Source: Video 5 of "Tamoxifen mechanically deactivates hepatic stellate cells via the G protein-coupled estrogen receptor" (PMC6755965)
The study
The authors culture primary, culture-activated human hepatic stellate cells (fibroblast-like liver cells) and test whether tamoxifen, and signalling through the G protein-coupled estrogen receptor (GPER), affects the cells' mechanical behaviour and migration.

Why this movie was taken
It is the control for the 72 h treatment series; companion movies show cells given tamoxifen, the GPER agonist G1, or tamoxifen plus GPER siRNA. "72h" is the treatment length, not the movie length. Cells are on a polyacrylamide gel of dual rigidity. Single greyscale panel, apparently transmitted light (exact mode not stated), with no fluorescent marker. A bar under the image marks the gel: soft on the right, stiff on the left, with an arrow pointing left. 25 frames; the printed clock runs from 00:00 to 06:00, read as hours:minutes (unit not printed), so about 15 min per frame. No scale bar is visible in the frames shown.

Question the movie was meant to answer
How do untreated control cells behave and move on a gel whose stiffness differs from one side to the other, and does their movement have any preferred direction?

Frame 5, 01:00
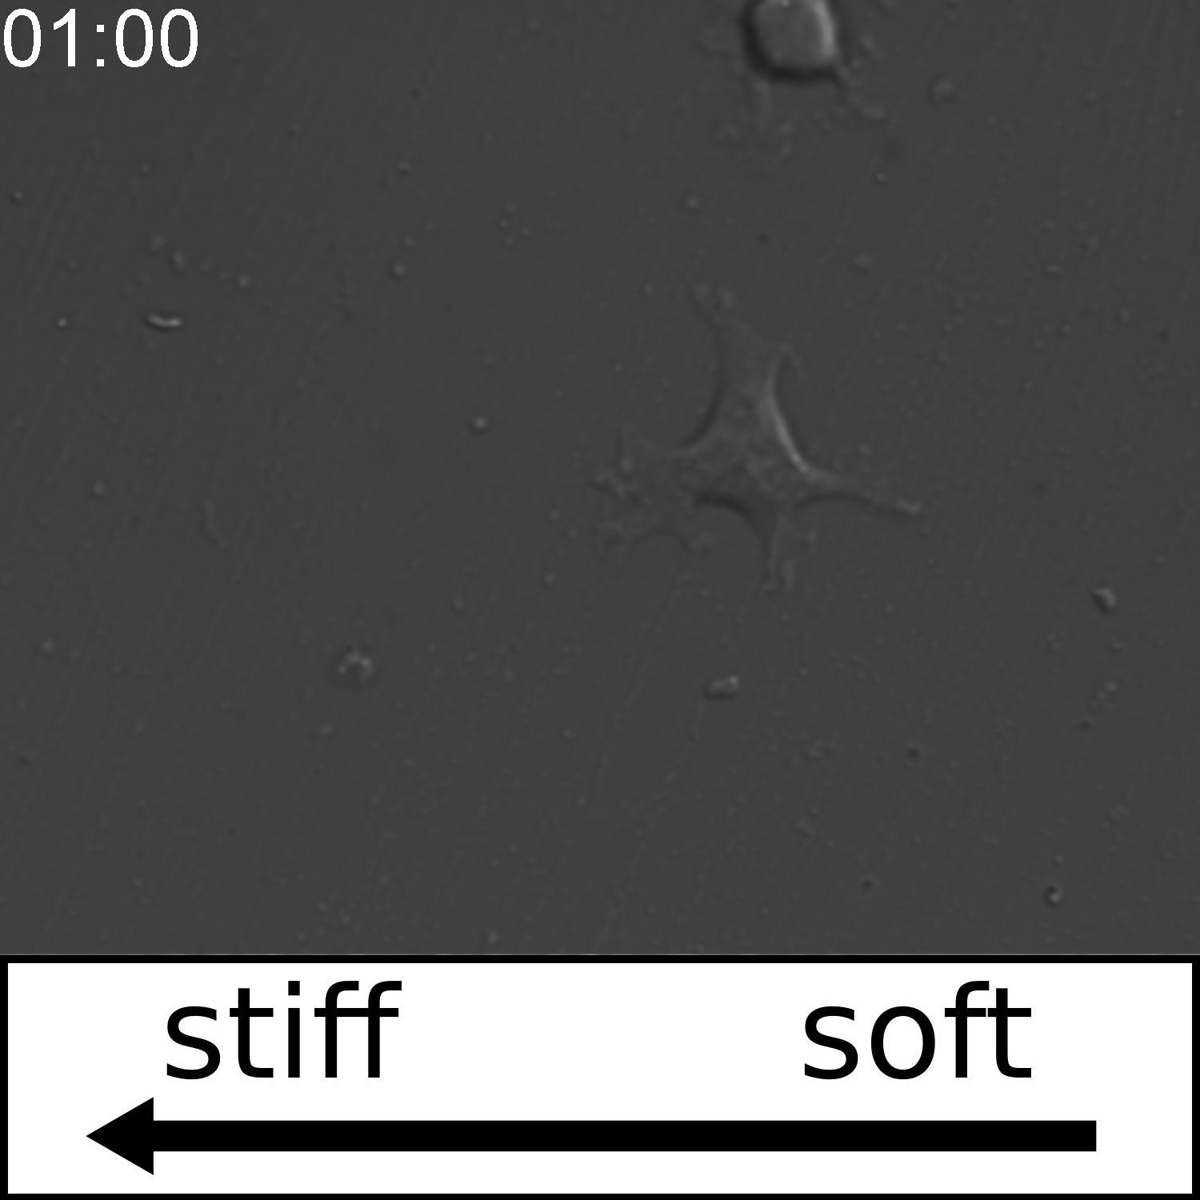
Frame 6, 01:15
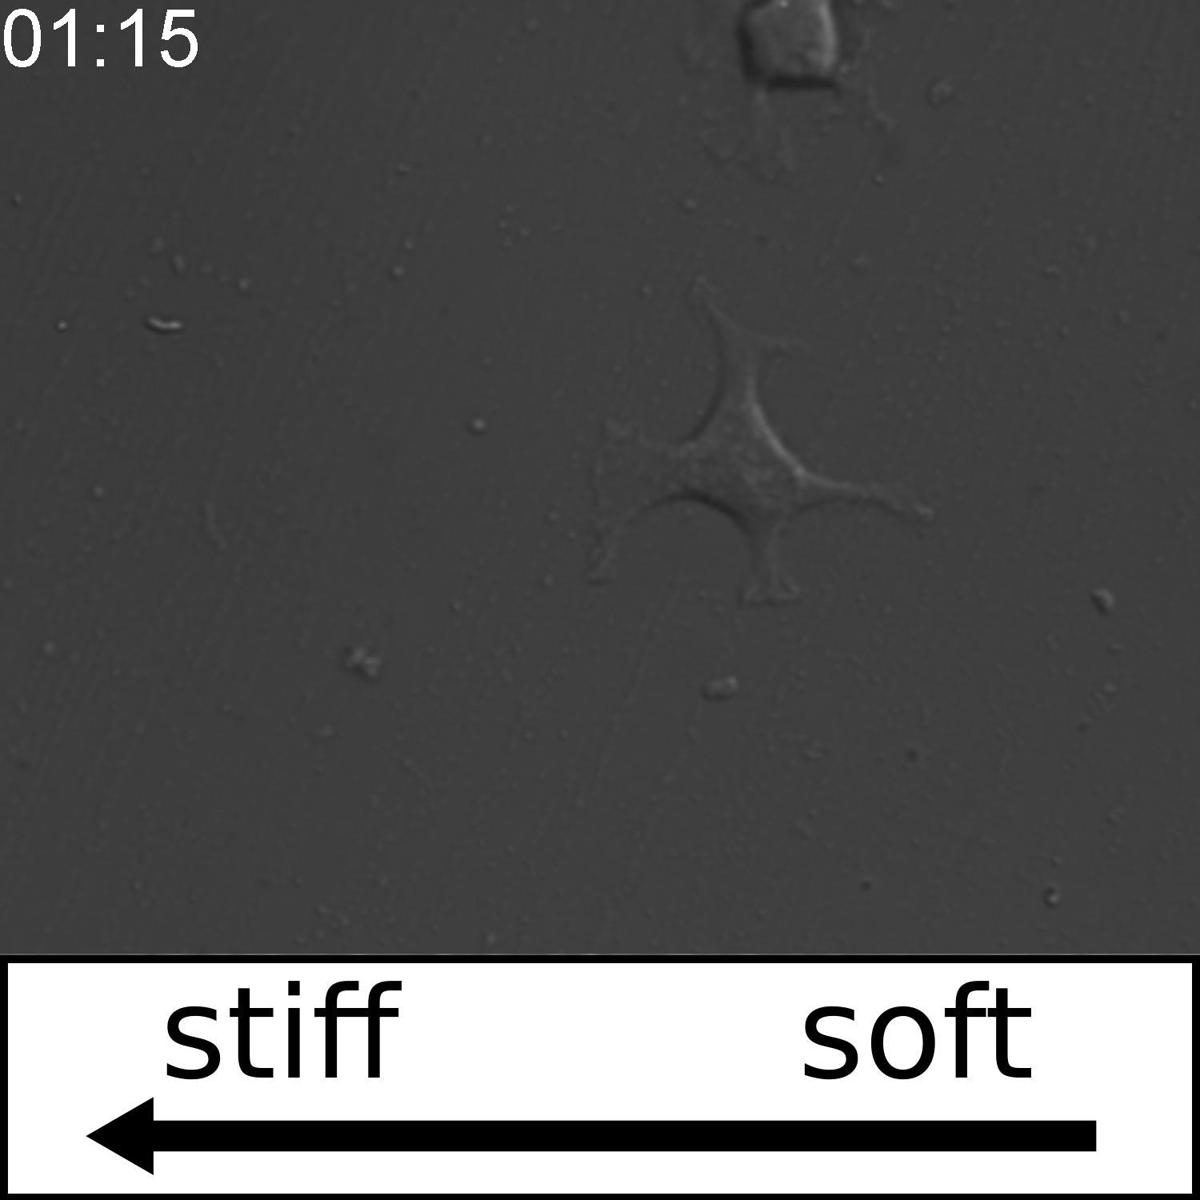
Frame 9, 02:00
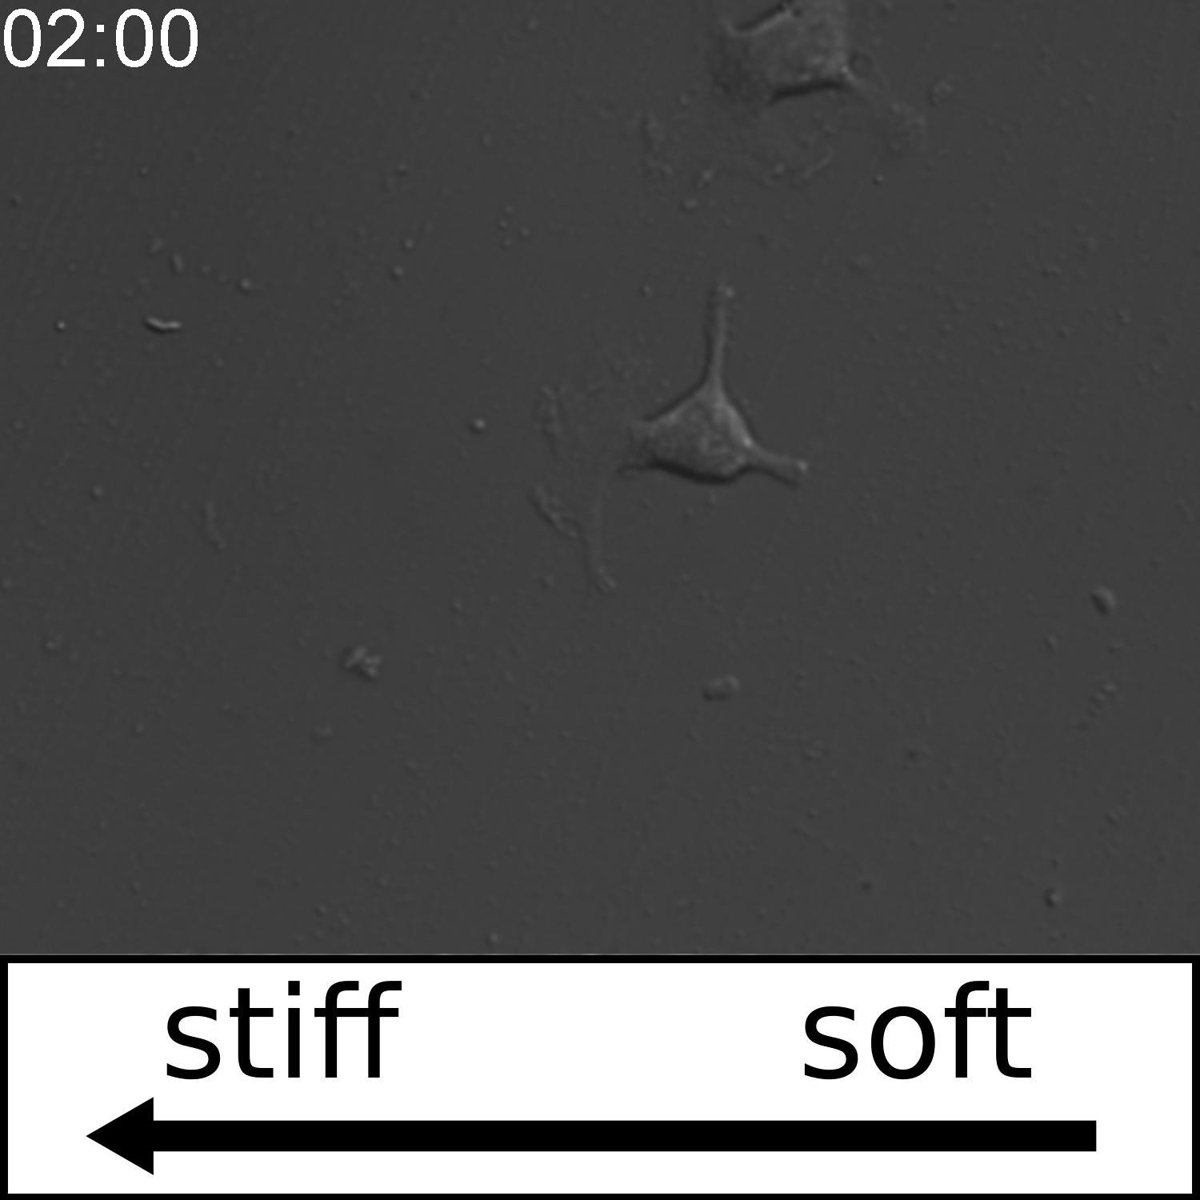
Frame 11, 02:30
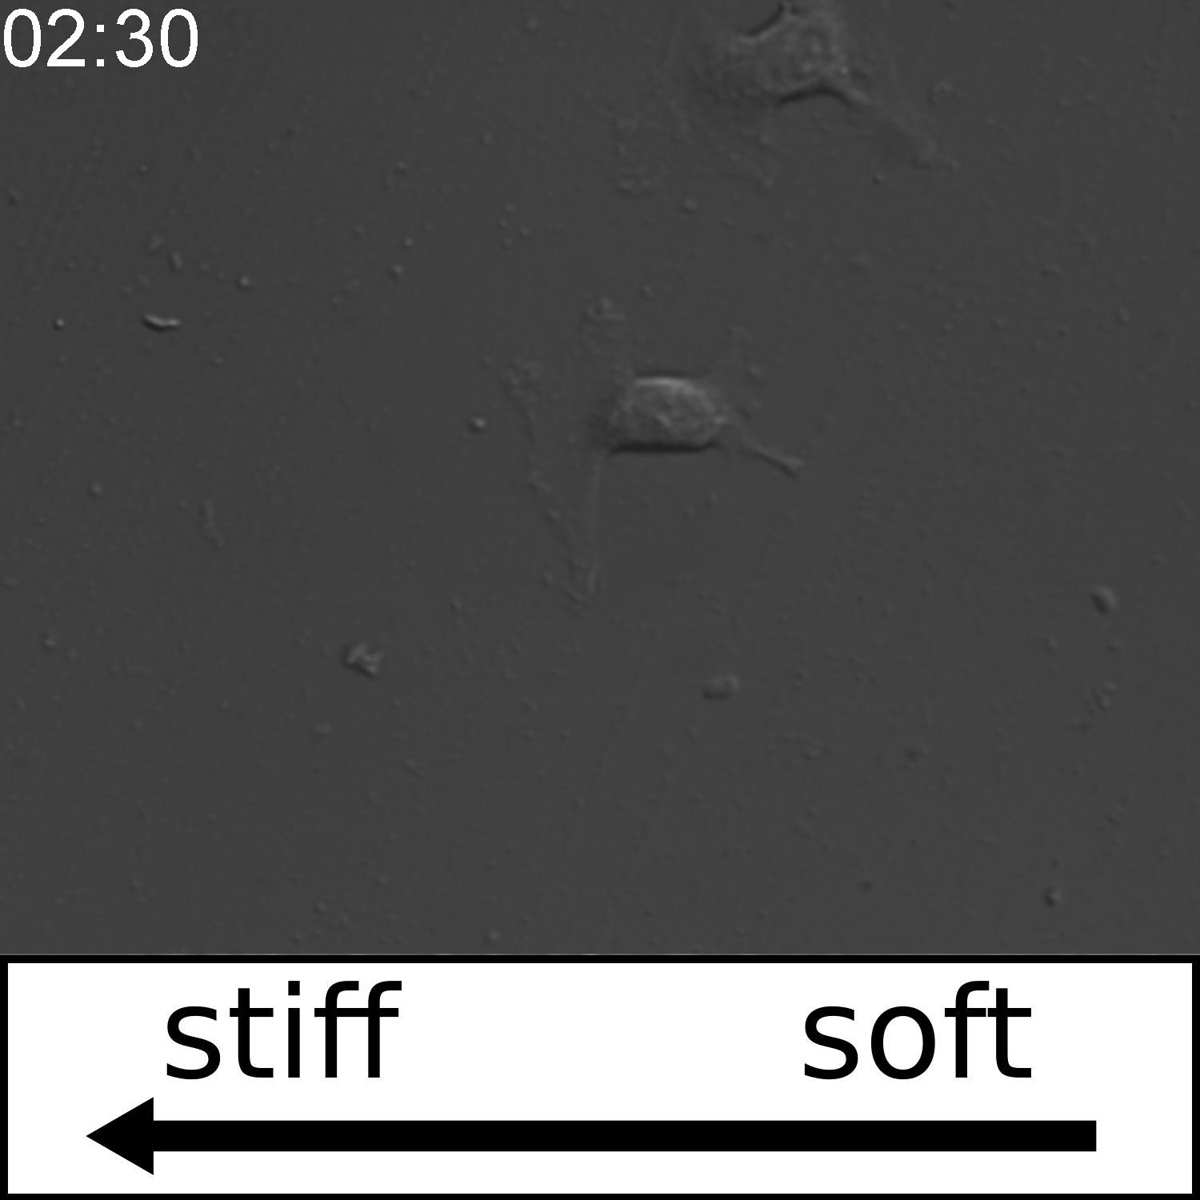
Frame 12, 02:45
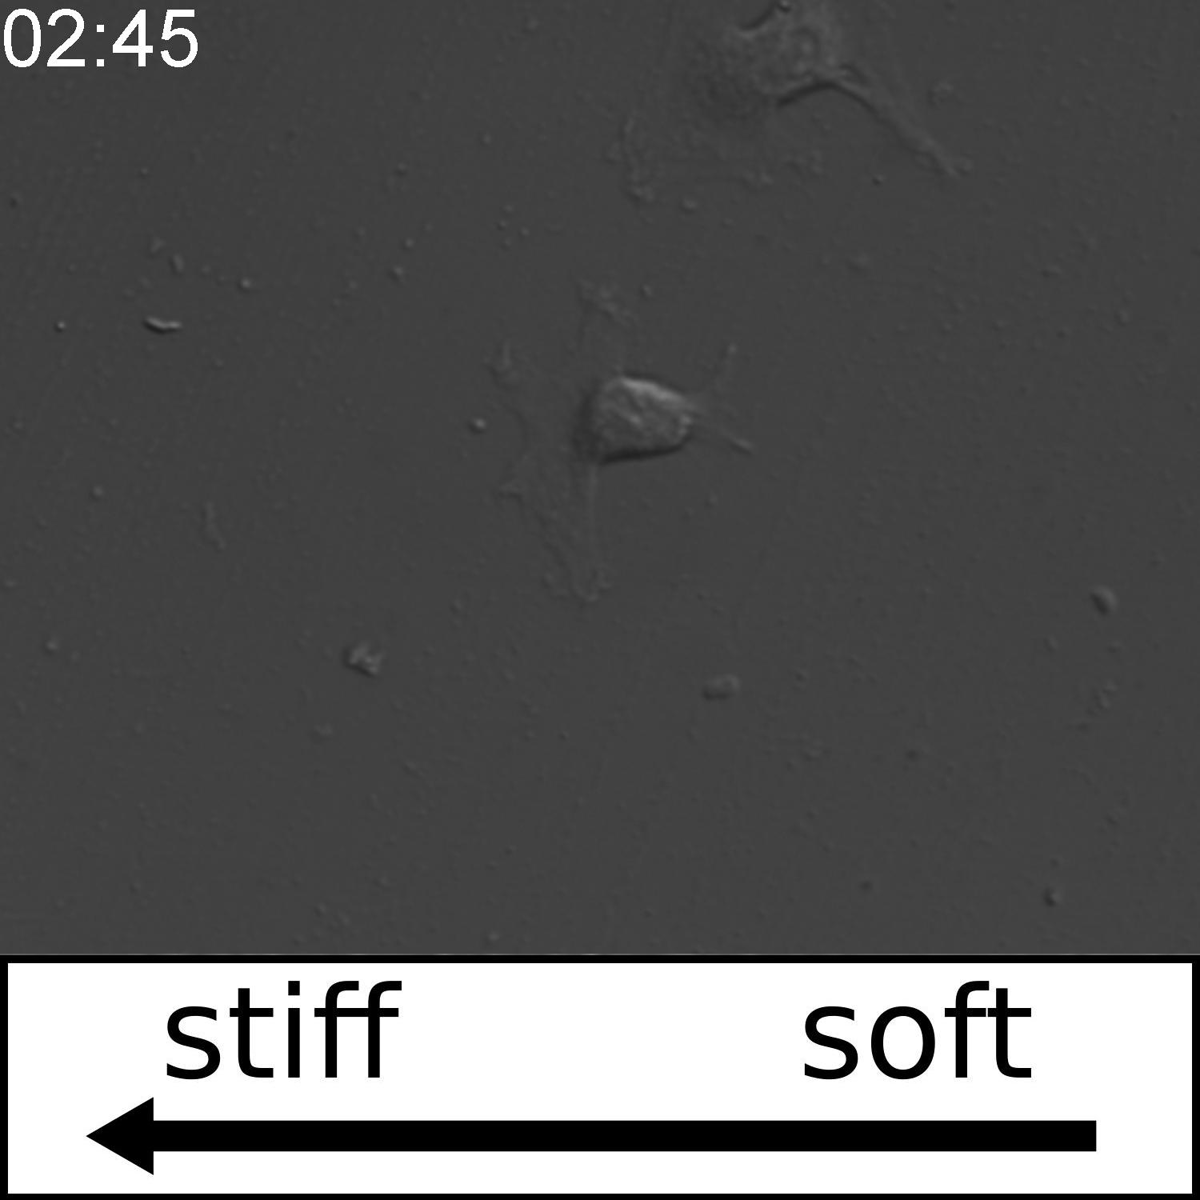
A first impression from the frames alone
The cell becomes thicker and less spread as it moves stiffward. Seen: the cell is flattest and broadest as the star of 01:00-01:30. From 02:15 it travels as a compact, high-relief body with strand-like arms, and it never regains that flat body or broad sheet. It moves fastest (about 02:45-03:30) while compact. Known: fibroblast-like cells, including stellate cells, usually spread more on stiffer substrate. Inference: local stiffness may change little along this path, so the travel may not be a response to a gradient. Alternatively, migratory state may override stiffness-dependent spreading, for example if rising contractility outpaces adhesion. The notes contrast the two cells' shapes but do not ask why this cell's shape runs opposite to the expected stiffness trend.

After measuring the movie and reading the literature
Cell body rounds up behind a thin front
In the one cell traced, the thick body gathered into a mound as it moved toward the stiff side of a gel, but an almost invisible thin sheet around it meant that the ground it covered did not measurably shrink during its fast travel.

What cannot be settled comes first: this is one cell, hand-traced, with no membrane label, force data, stiffness map or uniform-gel control. The cause of its shape change is untested.

The first reader saw a stellate cell spread as a flat star, then travel toward the stiff side as a compact, thick body with strand-like arms, and asked why it spreads less where it should spread more. Half of that holds.

The thick body does round up. Its outline changes from a concave star to a smooth mound between 01:30 and 02:30-03:00, and its optical relief rises. Its steadiest advance, about 30 pixels per frame in five of five steps, falls at 02:30-03:30 while rounded; after 04:15 it nearly stops. Focus and drift do not explain this.

But the cell is not measurably less spread during the run. With contrast raised, a very thin sheet with a continuous edge lies ahead of the body, and later between its arms, through about 03:45. Including it, the footprint averages 28 thousand square pixels in the star and is 29-34 thousand in five of five fast frames, though three of these are within tracing error. It peaks near 37 thousand at 03:45, partly on an uncertain edge; shrinking or growing all outlines keeps that peak. This comes close to the reader's own refutation test.

Some measurements favour the reader. The cell's overall reach (convex hull) contracts by about 23% at 02:00-03:00 before recovering, and after 04:45 the broad part is about a third smaller than in the star. That late loss comes with little further travel, so gel position alone explains it poorly.

The best reading, about 70%, is normal polarisation after plating. The cell was still round at time zero although the Methods allow 1-2 h for attachment. Fibroblasts are known to gather nucleus and mass behind a protruding front, even without a gradient (PMC7463699). The late stall, with one arm reaching toward a flat neighbour, stays open.

Companion movies give no rule: of three motile cells, one compacts, one does so late and one flattens as it goes stiffward. Tamoxifen and G1 cells are compact and stay put.

The paper's durotaxis figures plot displacement, speed and tracks, not shape. Pancreatic stellate cells are larger and faster on stiffer gel as a population (PMC12136172); one cell cannot overturn that. The finding is ordinary, and its premise for the fast phase is largely a display effect.

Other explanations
1) Spreading truly runs opposite to stiffness (about 5%): FOR, broad area is lowest at the most stiffward positions (f20-25). AGAINST, footprint is highest at f16 (core x 519) after most of the travel, then falls with only about 20-40 px more displacement, so position alone is a poor cause; Video 4's cell flattens while going stiffward. No stiffness map, so not excluded.
2) Little local stiffness change along the path (cannot tell; compatible with the best explanation): the movie shows no boundary. Methods located it with FluoSpheres not shown here; the authors assign such cells to the gradient region.
3) Focus/DIC artefact as the cause of rounding (about 3%): affects frames 1-4 only. But low display contrast hides the lamella and probably created the 'strand-like arms' reading.
4) Contact with or pull by the upper neighbour (about 10%, late phase only): an arm points toward the flat neighbour from f17-25 as travel slows. Untested.
5) Contractility outpaces adhesion (about 12%, mainly frames 8-11 and late): hull contraction and thinning arms fit it; needs force data.

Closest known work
Nearest: PMC7463699 (opened in passages): polarising, spreading fibroblasts move nucleus and cell mass to the rear behind a protruding front, without any gradient. Same: mass gathered in a body behind a thin front. Different: Rat2 cells, no stiffness gradient. Left as new: only that one hepatic stellate cell on a dual-rigidity gel looks the same.
PMC12136172 (opened in passages): pancreatic stellate cells are larger and faster on stiffer gel, also within a gradient; a population comparison, the trend the finding was said to violate.
PMC5451433 (opened in passages): pancreatic stellate cells at a soft-stiff PAA boundary; displacement and speed, no along-path shape in passages read.
PMC6863396 (opened in passages): rounded retracting rear in 3D matrix; RhoA and caveolae at the rear in durotaxis; other cells.
PMC10715917 (opened in passages): theory in which large spreading flattens the nucleus and raises drag, lowering speed.
PMC5948700 (opened in passages): Schwann cells durotax with increased spread area on steep but decreased area on shallow gradients.
PMC10550287 (opened in passages): fibroblasts polarise and migrate after initial spreading.

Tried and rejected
Automatic texture thresholding for footprint: leaks into gel scratches (frames 4-5), adds a halo and breaks the thin lamella. First polygon run returned nothing, repeated as a check. Core centroid at frame 5 is unreliable, and so is its stiff-side thin area (19.6k). Idea that speed follows stiff-side thin area: came out against. Micrometre conversion from S14b not used, since the plotted track is not proven to be this cell. Companion areas not traced: out of focus (siRNA movie), overlapping cells and tile seams (10 d control).

